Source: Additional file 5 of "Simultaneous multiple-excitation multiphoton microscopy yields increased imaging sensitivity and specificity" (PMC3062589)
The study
The authors built a two-photon microscope with two independently tuned infrared lasers, one for each fluorophore (ME-MPM), and compare it with the usual two-photon imaging at one intermediate wavelength (SE-MPM) in fixed cells and living brain slices.

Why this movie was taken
It is the single-wavelength (SE-MPM, 970 nm) comparison for a two-laser movie of an adjacent slice. It shows the cortex in a living 250 µm slice from an embryonic day 17 ICR mouse. Cells were labelled by in utero electroporation with hrGFP (green) at E14 and DsRedII (red) at E15, intended to give two separate populations, each with one protein. Both proteins fill the cells and mark their position and shape. Single panel, green and red channels overlaid; 20× water objective, 37 °C. Z-stacks were taken every 10 min for a stated 12 h; the file has 84 frames, which does not exactly match, so timing per frame is unsure. No clock or scale bar is visible.

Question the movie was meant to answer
With one excitation wavelength, how well are the green and red cells told apart, and how do they move and fare over time?

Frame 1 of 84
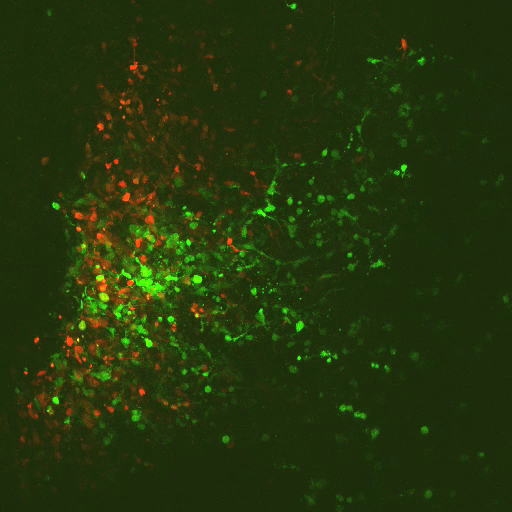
In the embryonic cortex, progenitors lining the ventricle divide and send newborn neurons outward. In other work, these neurons pass through a multipolar stage in the subventricular and intermediate zones, then become bipolar and climb radial glial fibres toward the pia. In utero electroporation reaches cells at the ventricular surface, so hrGFP given at E14 should mark a cohort about a day ahead of the DsRedII cohort from E15. The movie asks whether one wavelength can separate these cohorts while they migrate and survive in the slice.

The two cohorts are offset. DsRedII cells crowd along one border of the labelled field, probably the ventricular side, while hrGFP cells also lie there but extend much farther into the tissue, as a day's head start predicts. Unequal electroporation sites could contribute, since one stretch of this band is mostly DsRedII. Many cells read clearly as one protein, but several in the crowded band give both signals. They may be progenitors transfected twice, cells stacked in depth, or spectral crosstalk.

Some hrGFP cells carry branched or elongated processes, consistent with migrating neurons or glia. Others are round and process-free or lie among beaded fragments, suggesting that some are injured; one frame cannot say whether slicing, imaging or an earlier insult is responsible. Movement and survival cannot be judged from one frame.

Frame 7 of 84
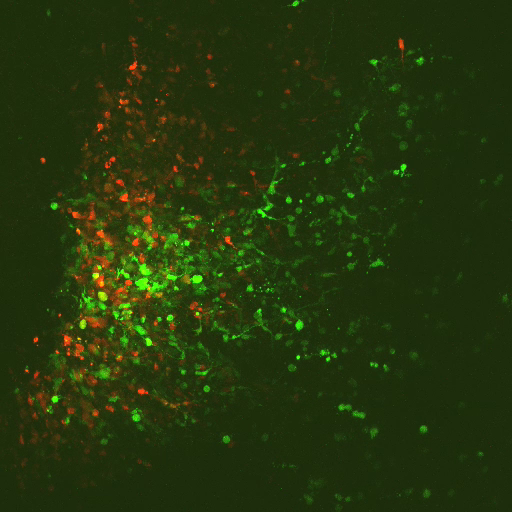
The two cohorts mostly hold their positions across these seven frames, roughly an hour: DsRedII cells stay crowded in the presumed ventricular band and hrGFP cells stay spread beyond it. Most of the slight displacement is shared by neighbours, so it is probably slice drift. In other work, multipolar cells move only 2–4 µm per hour and change direction often (PMC4231986), so little net progress does not mean migration has failed.

One hrGFP cell shows such wandering. Beyond the band, near the large branched cell, it moves about two cell widths sideways, parallel to the band, with no process leading the way at the turn, then comes partly back.

Elsewhere shape changes more than position. An oval hrGFP cell at the ventricular edge of the band becomes rounder, as does an irregular hrGFP cell far out in the tissue. Retraction, early injury or a change in depth could explain this. The outlying DsRedII cell keeps its slender, elongated form.

The same few cells in the band still carry both signals. Because equally bright hrGFP neighbours show little DsRedII signal, double transfection or fixed overlap in depth now seems likelier than simple bleed-through.

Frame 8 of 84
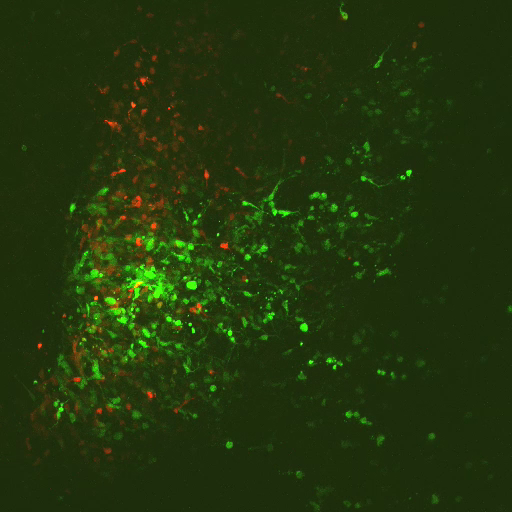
Frames 7 and 8 are probably not neighbours in time, because cells throughout the slice are suddenly in a different state while the landmarks stay in place. Ten minutes is too short for so many neurons to migrate, reshape or change fate together. Allowing for a shift of about one cell width, the large hrGFP cluster, the bright round hrGFP cell beside it and the branched hrGFP cell beyond the band all match, but the processes and small cells between them do not. A focus change could replace cells, but it would not so readily leave the same cells with different processes, so a break in the series is likelier than a flexing slice.

Total DsRedII signal is about 40% lower than one frame before, while hrGFP signal is unchanged. A whole cohort does not die in ten minutes, so this is not evidence that E15 cells are being lost. Where the slender outlying DsRedII cell lay, there is now an oval DsRedII cell, perhaps the same one without its process.

A round cell that carried both signals now reads mainly as hrGFP. If it is the same cell, its DsRedII content differs between the two times, which simple bleed-through from a constant hrGFP level would not produce.

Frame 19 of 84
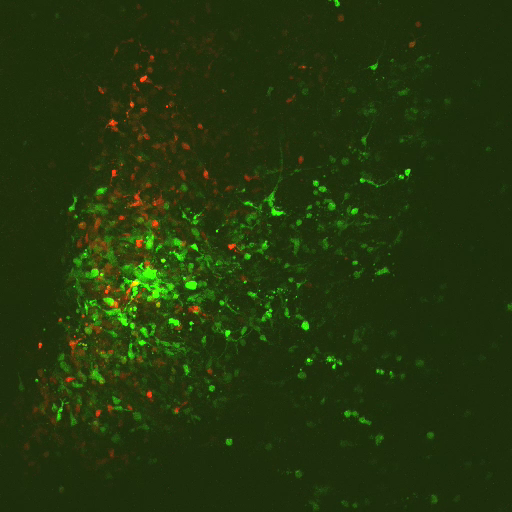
A few neurons now move on their own while most cells stay put, over roughly two hours if frames are 10 min apart. A bright DsRedII cell just beyond the crowded core shifts about two-thirds of a cell width away from the presumed ventricular side, mostly mid-interval, then slows. The large round hrGFP cell nearby barely moves, so this is not slice drift. Saltatory motion fits a migrating neuron. Farther out, an hrGFP cell advances about two cell widths in the direction of its process and now sits at the edge of the field, probably by pulling its soma along that process.

Shape is also dynamic. An hrGFP cell at the ventricular edge of the band is compact at first, then sends out a process longer than its soma within about four frames and keeps it, so compact cells here can still polarise. The large branched cell has straightened one long process while a side branch looks reduced.

Many distant round cells and beaded fragments barely change, suggesting static or damaged cells. The double-signal streak in the core persists, so overlap, co-expression and crosstalk remain unresolved there.

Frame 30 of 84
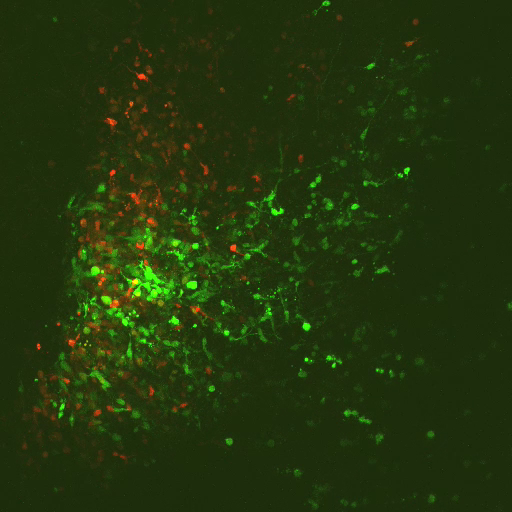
Several neurons in this interval reshape their processes while their somata mostly stay put, as cells do when they probe or establish a path between moves. The DsRedII cell that advanced earlier has nearly paused just beyond the core and now carries a longer process pointing outward. A second DsRedII cell nearer the core also extends an outward process early on, then keeps it with little soma movement. The outlying DsRedII cell changes from oval to angular, with a fine process at its outer side. These look like leading processes, although the radial fibres they may follow are unlabelled.

The hrGFP cell at the far edge stays in view. It stays nearly still, then late on its soma looks two-lobed and shifts sideways by over one cell width, and it puts out a new branched process obliquely back toward the ventricular band. The cell is therefore probably choosing a new direction. The large branched cell's long process has become thinner or fainter, through retraction or a focus change.

Near the core, small round hrGFP bodies gather beside intact cells, possibly fragments from local degeneration. Widespread death is not evident. The double-signal streak has drawn into a compact spot, still flanked by a DsRedII process, so overlap and co-expression remain possible.

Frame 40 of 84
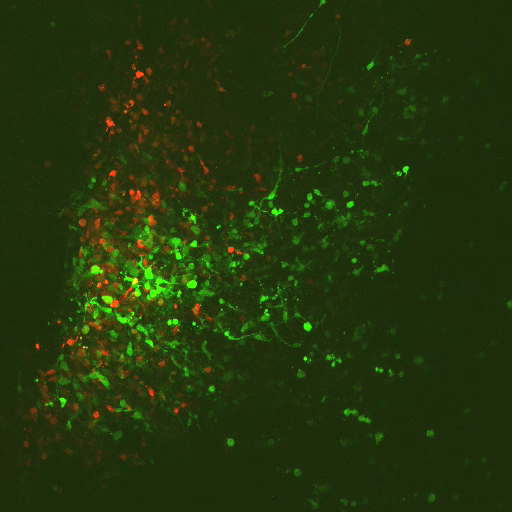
Process growth and retraction now outpace soma movement. The hrGFP cell at the far field edge keeps its soma almost in place, while the process it sent obliquely inward lengthens steadily to about ten soma widths. A swelling forms in this process just ahead of the soma and moves about three soma widths along it. In other work, a swelling in the leading process precedes movement of the soma (PMC3062553, PMC7490296), so this is probably a leading process preparing for a move, though an early axon is possible.

The two DsRedII cells outside the core do the opposite. The inner one pulls in its outward process and becomes compact late in the interval. The other's process shortens and becomes lumpy, with no forward soma movement. The outlying DsRedII cell also draws in its fine process and rounds up. These processes were therefore probably exploratory or unstable, or the cells are stressed.

The large branched hrGFP cell's long process is thick and bright again, so its earlier fading was not lasting retraction. Below the core, one irregular hrGFP body abruptly resolves into adjacent round bodies; division, fragmentation or separation of overlapping cells could explain this. The double-signal spot persists with the DsRedII streak beside it, which is compatible with two touching cells.

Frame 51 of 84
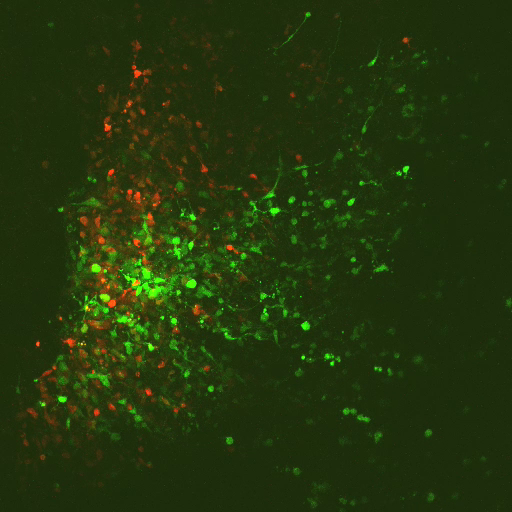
The far-edge hrGFP neuron makes one quick leap. Within the first two frames, about 20 min, its soma travels about three soma widths along the inward process and stops where the swelling lay, leaving a short trailing stub. It then stays put for the rest of the interval, while the process tip extends, curls and draws back slightly. Swelling, leap and pause fit saltatory migration along a leading process, so my early-axon suggestion looks less likely. The cell heads obliquely back toward the presumed ventricular side, so this is not simple radial climbing toward the pia.

Two touching hrGFP cells beyond the core also part. Around frame 44 one grows a process, then moves about three cell widths sideways, parallel to the band; the other drifts inward toward the branched cell.

The two DsRedII cells just outside the core remain stalled, but the outlying DsRedII cell puts out a short process on a new side. The large branched hrGFP cell keeps its long process while its finer branches rearrange.

Beyond the core, several thin hrGFP processes become beaded or shorter, which suggests local degeneration, perhaps from slicing or light exposure, although most cells persist. The double-signal spot becomes more DsRedII-dominated and distinct from adjacent hrGFP cells, which favours overlap without excluding crosstalk.

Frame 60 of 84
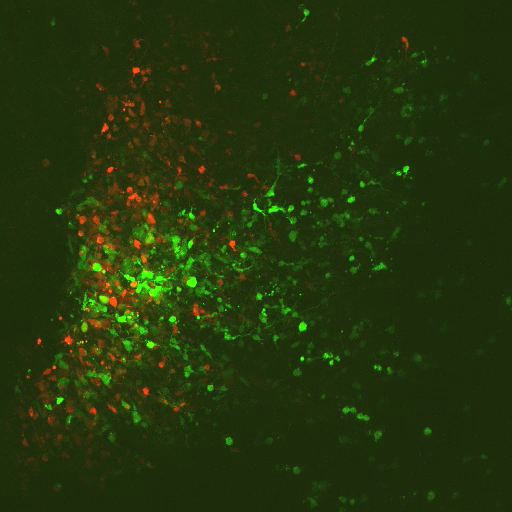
Several hrGFP neurons now withdraw processes faster than their somata move, so migration here is stalling or being redirected. The far-edge cell stays where its leap left it while its inward process shortens, lengthens and then collapses over the last three frames to a stub. Reversal before a new direction is chosen, stress or a tilt out of focus could explain this; its earlier advance was a bout, not sustained migration. The hrGFP cell that had run sideways beyond the core turns round, moves back about two cell widths by frame 55 and then sits rounded, so it too was not following a fixed path. A small cell near the core also loses its long curved process, and the large branched cell's long process thins while its basal branches stay prominent.

DsRedII cells show some opposite behaviour. The outlying cell thickens and lengthens the short process it had started and draws its soma out along it. The outer stalled cell nudges sideways and swings its short process to a new angle, while the inner one regains a thin outward extension, so neither is inert.

The core's double-signal spot shrinks, but two round cells near the presumed ventricular edge keep steady mixed signal. Co-expression or crosstalk therefore remains plausible there.

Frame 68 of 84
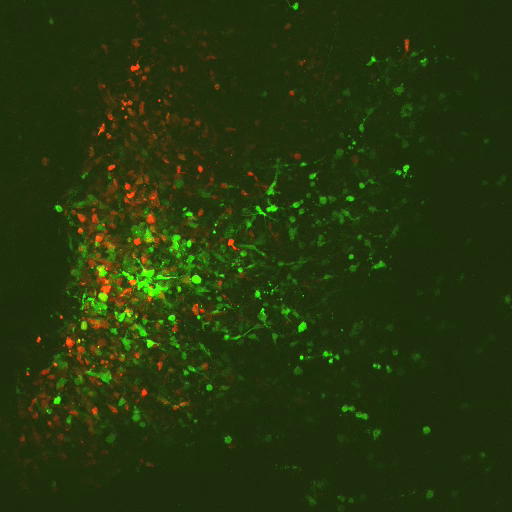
Cells are moving within the slice again, and in different directions, not as one outward wave. The hrGFP cell at the far field edge settles the question left by its retraction. Its soma moves nearly two soma widths away from the old process stub within three frames, then halts with a short process on another side, so it probably changed polarity instead of dying.

A DsRedII cell in the core moves about one and a half cell widths, mostly along the band and only slightly toward the presumed ventricular side, passing a steady double-signal neighbour. From early in the interval, a cell in the large hrGFP cluster extends a process outward, toward the bright round cell. That round cell, nearly stationary before, jumps about half a cell width outward late on. Whether they touch is unclear.

The outer DsRedII cells beyond the core make no clear advance. Beaded hrGFP fragments persist, but most cells survive.

One hrGFP-dominated core cell stretches and starts to shift, and abruptly looks mixed while it does so. Its signal turns mainly hrGFP again as its outline clears, favouring overlap in depth for that episode. The two steady mixed cells remain, so co-expression or crosstalk is still possible.

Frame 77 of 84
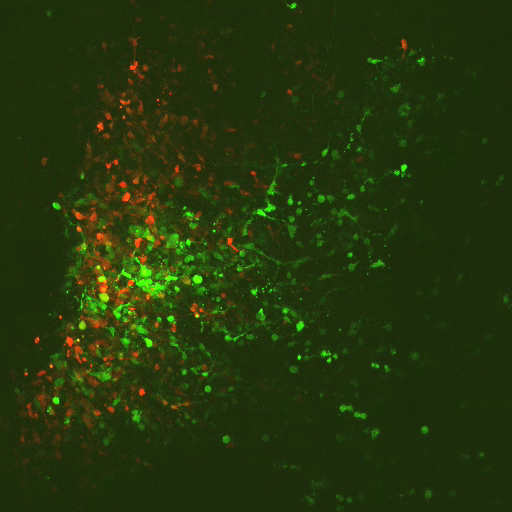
Most somata stay nearly still, but three hrGFP cells make distinct moves. Beyond the core, the cell that had wandered earlier grows a thin process and follows it for about four cell widths, mainly sideways along the band and slightly outward, reaching its farthest point near the end. In the large cluster, the cell that had sent a process outward shifts its body about one cell width into that process, leaving a thin, emptied rear. Its blunt front ends short of the bright round cell, so lasting contact is unlikely. The hrGFP-dominated core cell that had begun to stretch moves about one cell width along the band and stops beside the DsRedII cell that arrived earlier.

DsRedII cells remain active too. The outer stalled cell lengthens its short outward process without a matching soma advance, and a strand now links two DsRedII cells at the far end of the band. The inner stalled cell becomes lumpy, suggesting stress or several overlapping bodies. A mixed-signal spot appears where an hrGFP dot already lay beside it, favouring overlap or, less certainly, uptake of debris.

The two round mixed cells near the ventricular edge keep both signals, with slightly more DsRedII, and the newly arrived core cell now also reads as mixed. Co-expression, overlap or crosstalk remains possible.

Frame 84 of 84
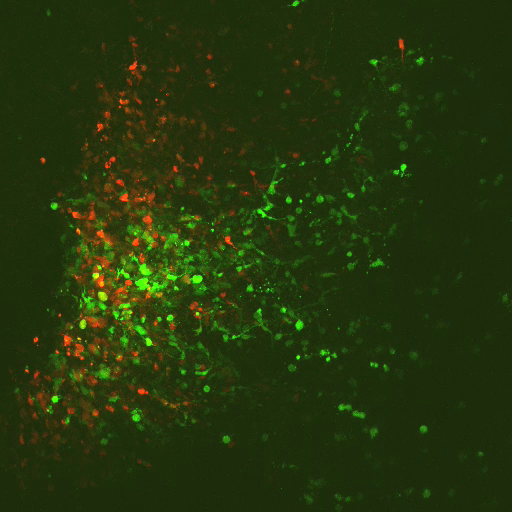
Cell remodelling continues to the end, while net migration stays small. The hrGFP cell that had just run sideways beyond the core turns round, retraces over two cell widths in about four frames, then comes partly out again, so its movement is a search rather than progress in one direction. At the presumed ventricular edge, an oval hrGFP cell becomes round; withdrawal before another move, preparation for division and stress all fit, and no division is seen. The outlying DsRedII cell shows a clearer thin process while its soma barely moves, and a round DsRedII cell lower in the band elongates, so the E15 cohort remains active too.

Beyond the core, hrGFP dots and a beaded strand persist, consistent with local degeneration, though most cells survive. The strand linking two DsRedII cells grows thinner and wavier but is still traceable.

Most cells remain assignable to one protein. The round mixed cells persist beside bright hrGFP cells without similar DsRedII signal, and their DsRedII share still edges up while hrGFP does not rise equally. This favours co-expression over simple bleed-through of a fixed fraction, but this single-wavelength movie alone cannot exclude overlap or a change in channel balance.

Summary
In the embryonic cortex, newborn neurons leave the ventricular surface, probe with unstable processes, then move in bouts. Frames 1–7 repeat frames 78–84 one for one, so the series starts at frame 8 and the jump there is not tissue deformation. Every seventh step (14 to 15, 21 to 22 and so on) also shows less change than a normal one, as if stacks came in hourly sets, so frames 8–84 probably span about 11–12 h.

DsRedII cells stayed mainly in the presumed ventricular band, while hrGFP cells extended farther out, as their head start predicts. A DsRedII cell advanced by frame 19 (under 2 h), then stalled. The far-edge hrGFP neuron grew an inward process by frame 40 (about 5 h), leapt three soma widths along it within two frames, paused, retracted it by frame 60 (about 8 h) and moved off again by frame 63. A second hrGFP cell beyond the core ran sideways and back at least twice (frames 44–55 and 68–84). Most somata barely moved, and some processes beaded. Total DsRedII signal rose steadily, about 1.7-fold, while hrGFP stayed flat.

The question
Partly answered. Most cells, especially isolated ones, read clearly as hrGFP or DsRedII (frames 19, 40 and 84). In the crowded core several carry both. About 18% of the DsRedII-bright area is also hrGFP-bright, against about 1% in the two-laser companion, though that slice is less densely hrGFP-labelled. Equally bright hrGFP neighbours lack DsRedII signal, so simple bleed-through is unlikely to explain all mixed cells; overlap and co-expression remain. A few cells make brief, variously directed moves, while many only reshape. In a rough count, about 4% of DsRedII cells here moved more than 6 pixels in an hour, against 10% in the companion, but the slices differ, so wavelength need not be the cause. Most recognisable cells persist, with local beading and no clear mass death.

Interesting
First, the far-edge hrGFP neuron formed a swelling in its leading process, leapt into it, then repolarised (frames 32–63). Swellings precede soma movement in other migrating neurons (PMC3062553, PMC7490296). It travelled back toward the presumed ventricular side, and multipolar cells are known to move sideways, up and down (PMC4231986). I am confident of the movement, less so of cell identity or anatomy. Radial-glia and ventricular markers, with centrosome tracking, would test this.

Second, the outlying DsRedII cell was oval at frame 8, angular with an outer process by frames 25–34, compact near frame 40, then grew a process on a new side and became slender by frame 65. It probably switched polarity, as multipolar cells do; tilt could contribute. Confidence is moderate; full z-stack reconstruction and post-fixation neuronal markers would help.

Third, one round core cell kept its hrGFP signal steady from frame 8 to 84 while its DsRedII-to-hrGFP ratio rose from about 0.3 to 0.8; a second also rose, partly through overlap. hrGFP cells outside the band stayed near 0.2. A constant bleed-through would not do this. A doubly electroporated cell accumulating slowly maturing DsRed (slow maturation: PMC1192791) fits; overlap, injury-related fluorescence or photochemical change could mimic it. Confidence is moderate that the ratio changes, low for the cause. Single optical planes and single-label control slices would separate these.

